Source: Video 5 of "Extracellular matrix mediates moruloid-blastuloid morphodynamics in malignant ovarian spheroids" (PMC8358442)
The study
The authors grow human ovarian cancer cells, from cell lines and from patients' ascites, in suspension on low-attachment dishes, where they form multicellular clusters. They study how the clusters are organised and what role extracellular matrix plays. They call solid clusters with a grape-like outline "moruloid" and compact clusters with a central cavity (lumen) "blastuloid".

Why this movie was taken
It is part of the basic description of live blastuloid spheroids, here from G1M2, a patient-derived xenograft line of high-grade serous ovarian cancer. No treatment is mentioned. Blastuloid cultures are usually about 1 week old; the age is not given for this file. Bright-field, single field, no fluorescent markers; spheroids rest on noble agar in defined medium. The methods give one frame every 15 min for 48 h, which fits the 193 frames; no clock or scale bar is visible in the two frames seen. A square at the upper left has a different background; the paper does not explain it.

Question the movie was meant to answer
How do the spheroids and their lumens behave over time, if they change at all?

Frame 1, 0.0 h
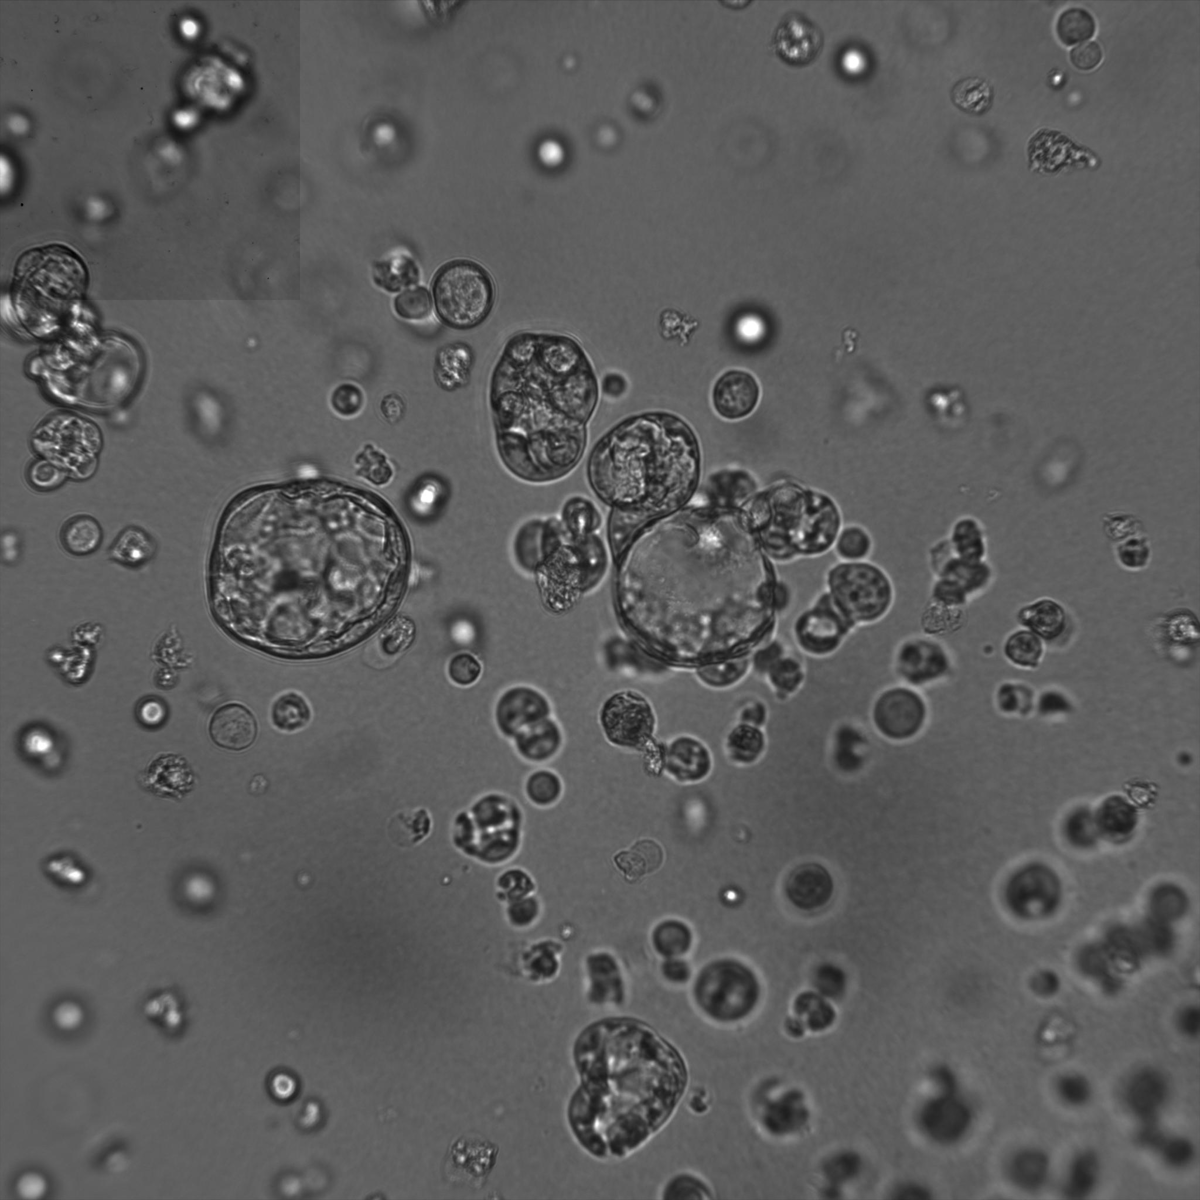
These are high-grade serous ovarian cancer cells that, denied a surface to attach to, have survived by holding on to one another. In the largest blastuloids the cells appear to form a thin, continuous wall around a cavity: two close contours run along the rim, and the spheroid at the centre has a fairly clear interior with granular material, perhaps wall cells seen face-on or shed cells, toward one side. In other epithelial cysts, such a wall works by cell-cell junctions sealing the layer while ion transport draws water inward, so lumen pressure stretches the wall and cortical actomyosin and matrix resist it. Whether these tumour cells do the same is a guess; bright-field shows neither polarity, junctions nor matrix.

The culture is mixed. Near the two large blastuloids sit a compact, lobed cluster in which individual cells still bulge, small doublets and clumps, round single cells, and ragged granular bodies that are probably dying cells. The central blastuloid touches a smaller rounded spheroid, with a tapered piece of tissue between them; one frame cannot say whether they are fusing, separating or merely adhering. The smooth, round outlines suggest walls under tension. Following untreated spheroids will show whether their lumens are static or swell, collapse or merge.

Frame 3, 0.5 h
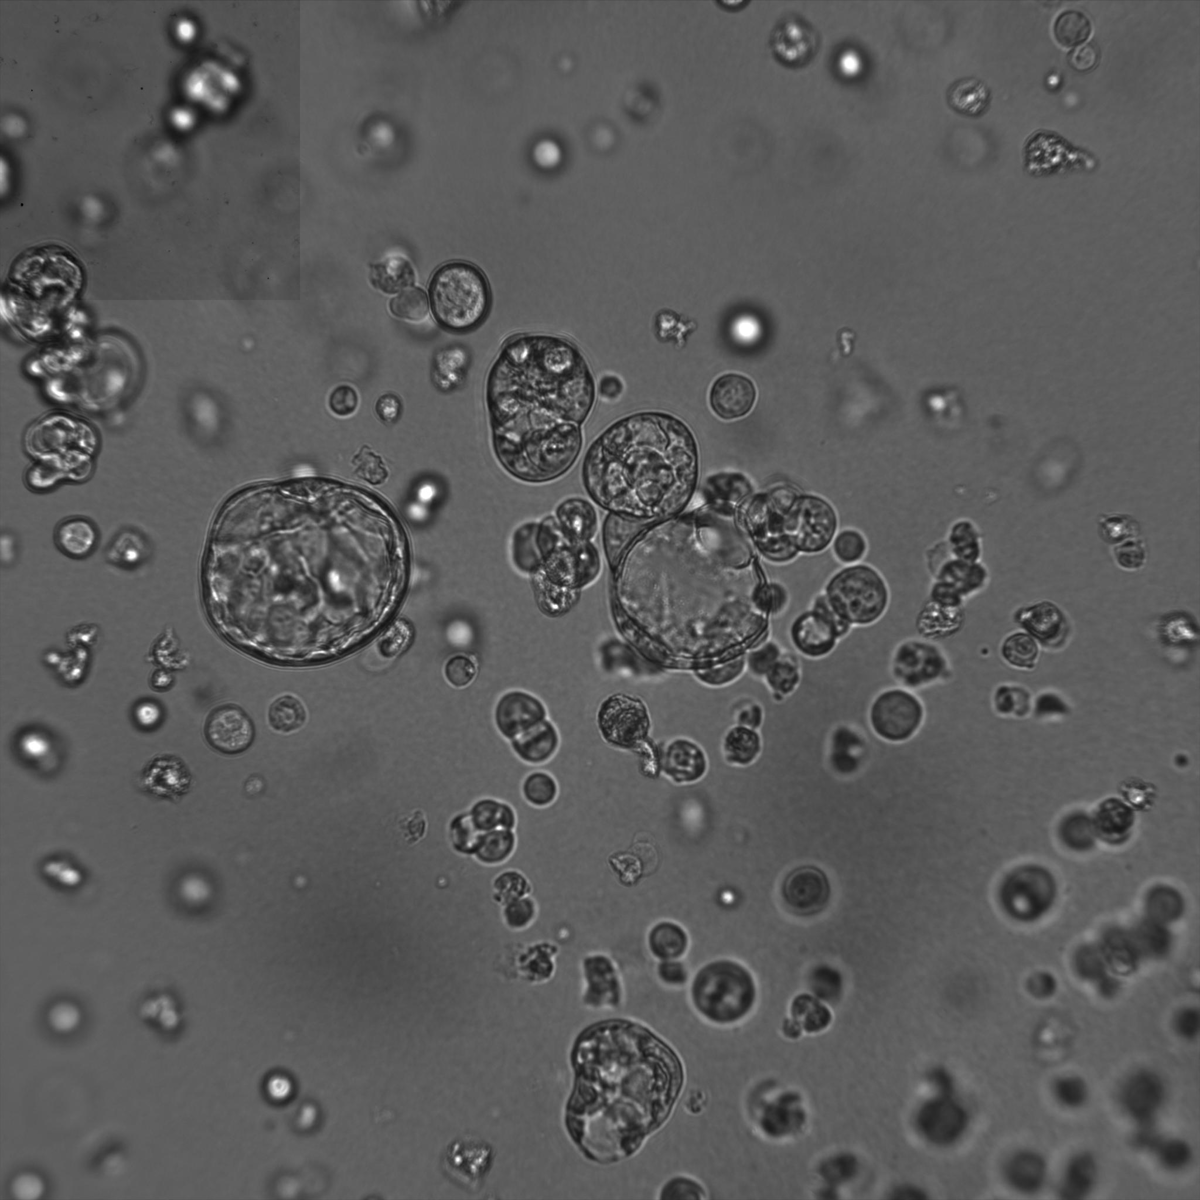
The cells within these spheroids are changing position, or whole spheroids are turning, much faster than the clusters change shape. In the smaller rounded spheroid touching the central blastuloid, the coarse granular mass gives way within half an hour to a different arrangement of distinct cell outlines, while its smooth boundary barely changes. The lobed cluster farthest below it also shows a new internal pattern. Rotation driven by cell crawling and traction is known in other epithelial cysts, but cells at 15-minute spacing cannot be followed well enough here to tell rotation from internal rearrangement, and a slight focus change adds to the difference.

The large neighbouring blastuloid looks about 5% wider and somewhat rounder. Fluid entering its lumen could do this, but so could a non-spherical body turning, so swelling remains tentative. The central blastuloid keeps its cavity, and the tapered tissue still joins it to its partner, with no sign of fusion or separation.

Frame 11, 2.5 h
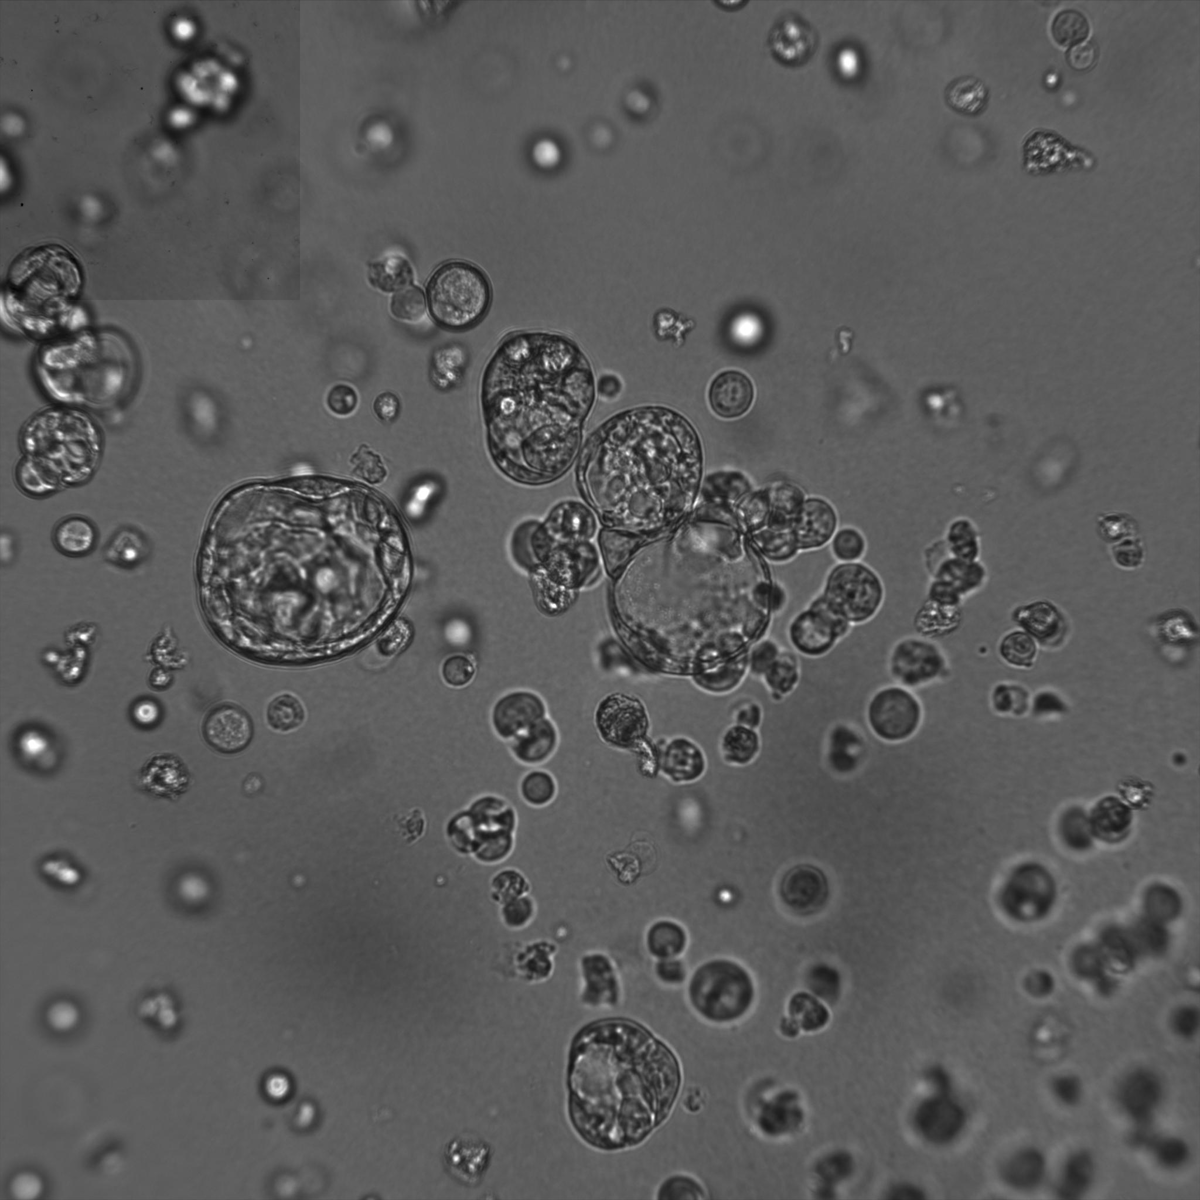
The large blastuloid next to the central one swells and then partly deflates, which suggests its lumen is a pressurised, leaky compartment. It widens smoothly until 2.0 h, then loses about 6% of its width within one 15-minute interval. Its rim, taut at the peak, becomes flattened and gently dented, and the wall looks thicker. This strengthens the swelling reading from 0.5 h, since turning would hardly slacken the wall. Slow filling with a fast drop is known from other epithelial cysts and from blastocysts, where stretched junctions open and fluid escapes. A leak here is probable, but active contraction of the wall could contribute, and no escaping fluid is visible.

The smaller rounded spheroid touching the central blastuloid instead keeps enlarging, by about 15% across, too fast for cell growth alone, so water uptake is likely. The lowest lobed cluster loses about 12% of its diameter between 0.8 and 1.2 h, its notch disappearing as it becomes compact, and then regains almost all of it by 2.5 h with a paler interior. A quick loss and slower recovery fits a leak and refill there too, though turning could contribute. The central blastuloid barely changes, so the spheroids are not synchronised.

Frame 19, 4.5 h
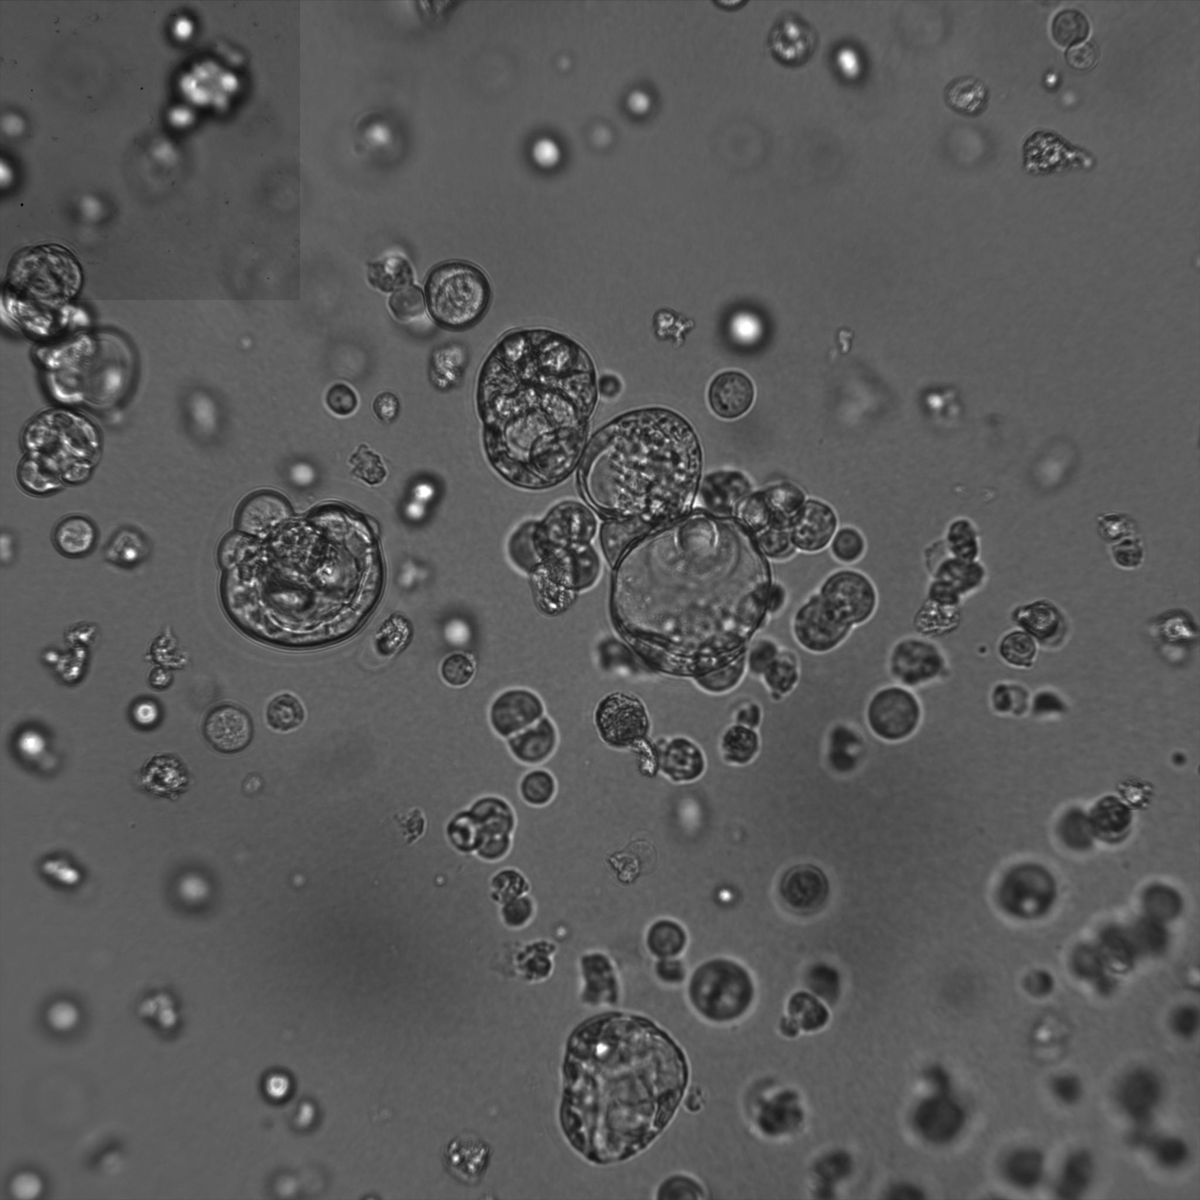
The large blastuloid collapses, then starts to recover, which fits a wall that fails and reseals. It still holds its size at 2.8 h, then shrinks abruptly by 3.2 h and is narrowest near 3.5 h, about a quarter less across. Its slack wall folds and thickens, and cells bulge outward as rounded lobes. That is far too fast for cell loss by death; rapid escape of lumen fluid is the likely cause, with actomyosin recoil probably helping to pull the wall in. The small drop before 2.5 h now looks like a prelude.

From 3.8 h the wall smooths and rounds, and by 4.5 h a crescent of clear space separates it from the inner mass, suggesting the lumen is refilling, though two lobes persist. A faint arc left near the former rim could be shed matrix, which bright-field cannot confirm.

The lowest spheroid meanwhile widens by roughly 15%, probably by filling. The smaller partner of the central blastuloid has stopped enlarging.

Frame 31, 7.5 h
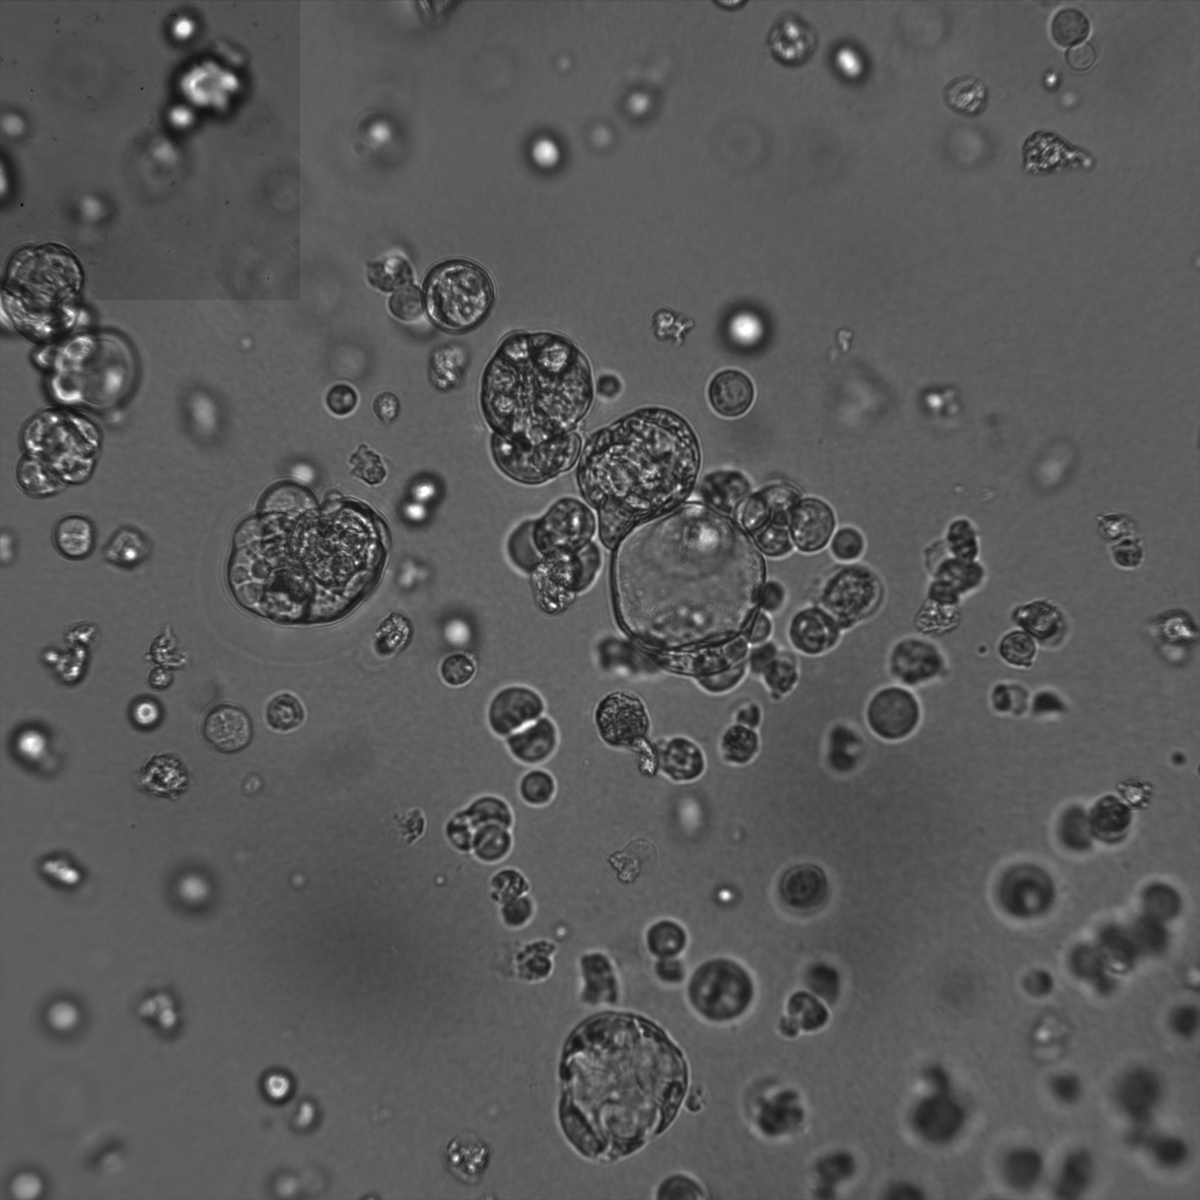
The large blastuloid goes through a second fill-and-empty cycle, so its wall can reseal well enough to hold fluid but not permanently. It widens by about 15% between 4.5 and 5.5 h, its rim rounding as clear space opens around the inner mass. Between 5.5 and 5.8 h it drops by about 7% in mean diameter, roughly a fifth of its volume if depth follows, then shrinks more gradually until about 7.2 h, when the lumen is hardly visible and cells crowd together as distinct outlines. A sudden breach followed by a smaller or intermittent leak fits, perhaps with active contraction. The faint arc now stands well clear of the shrunken wall, supporting something left at the former rim, either shed matrix or an imprint in the agar.

The central blastuloid keeps its open cavity. Its smaller partner loses its clear crescent in the same interval, 5.5 to 5.8 h: it becomes smaller and lobed, its cells crowd together, and it has only partly rounded up by 7.5 h. A leak with wall recoil is therefore likelier than turning alone. The lowest spheroid stays about the same width, but its interior clears while cells line the edge, consistent with a maturing cavity.

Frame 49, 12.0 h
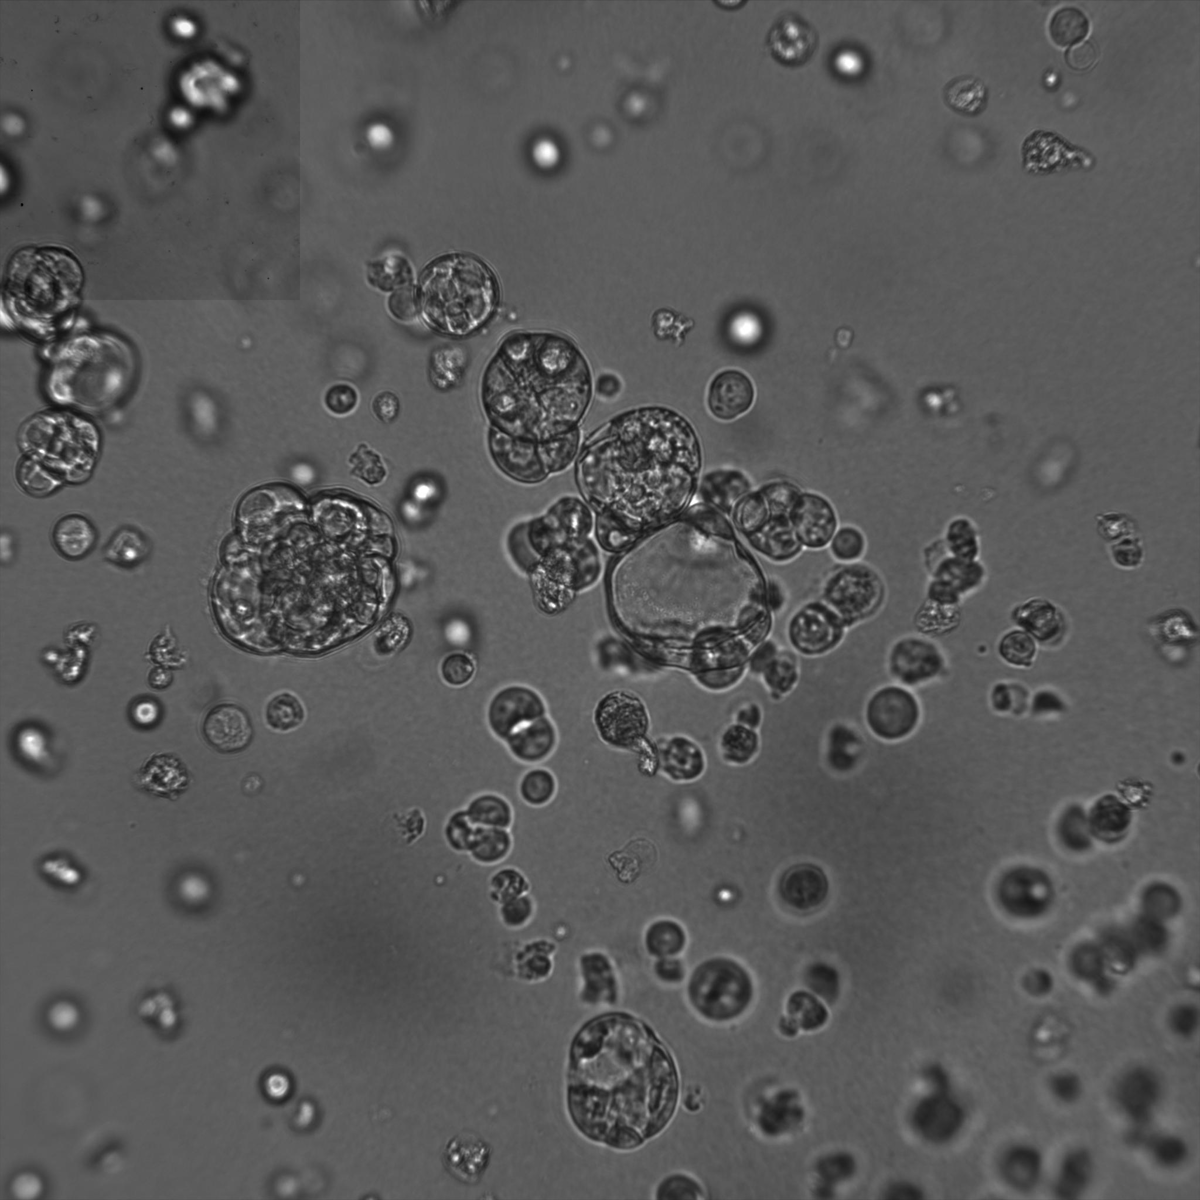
Filling and leaking now look general among the hollow spheroids, each on its own schedule. The large blastuloid refills a third time, gaining 15–20% in width, mostly by 10.5 h. Its inner mass stays crowded while rounded, clear bulges line the rim, so fluid may be collecting in several pockets, or slack wall cells may still be protruding.

The central blastuloid is not as static as I had suggested. It narrows slightly by 8.2 h, swells by roughly a fifth until 11.2 h, then sags by 12.0 h: its upper wall flattens and thickens while the cavity persists. Slow filling followed by a faster partial leak fits, possibly aided by wall contraction. Its smaller partner shrinks and becomes lobed again around 8.2–9.0 h, then rounds up, without fusing. A small round spheroid at the far end of the chain widens by about 15% and shows clear compartments among its cells, so it is probably opening a lumen of its own.

The lowest spheroid narrows, partly recovers, and narrows again, ending about 15% thinner with a thicker-looking wall. Repeated leakage therefore fits better than the steady cavity maturation I proposed.

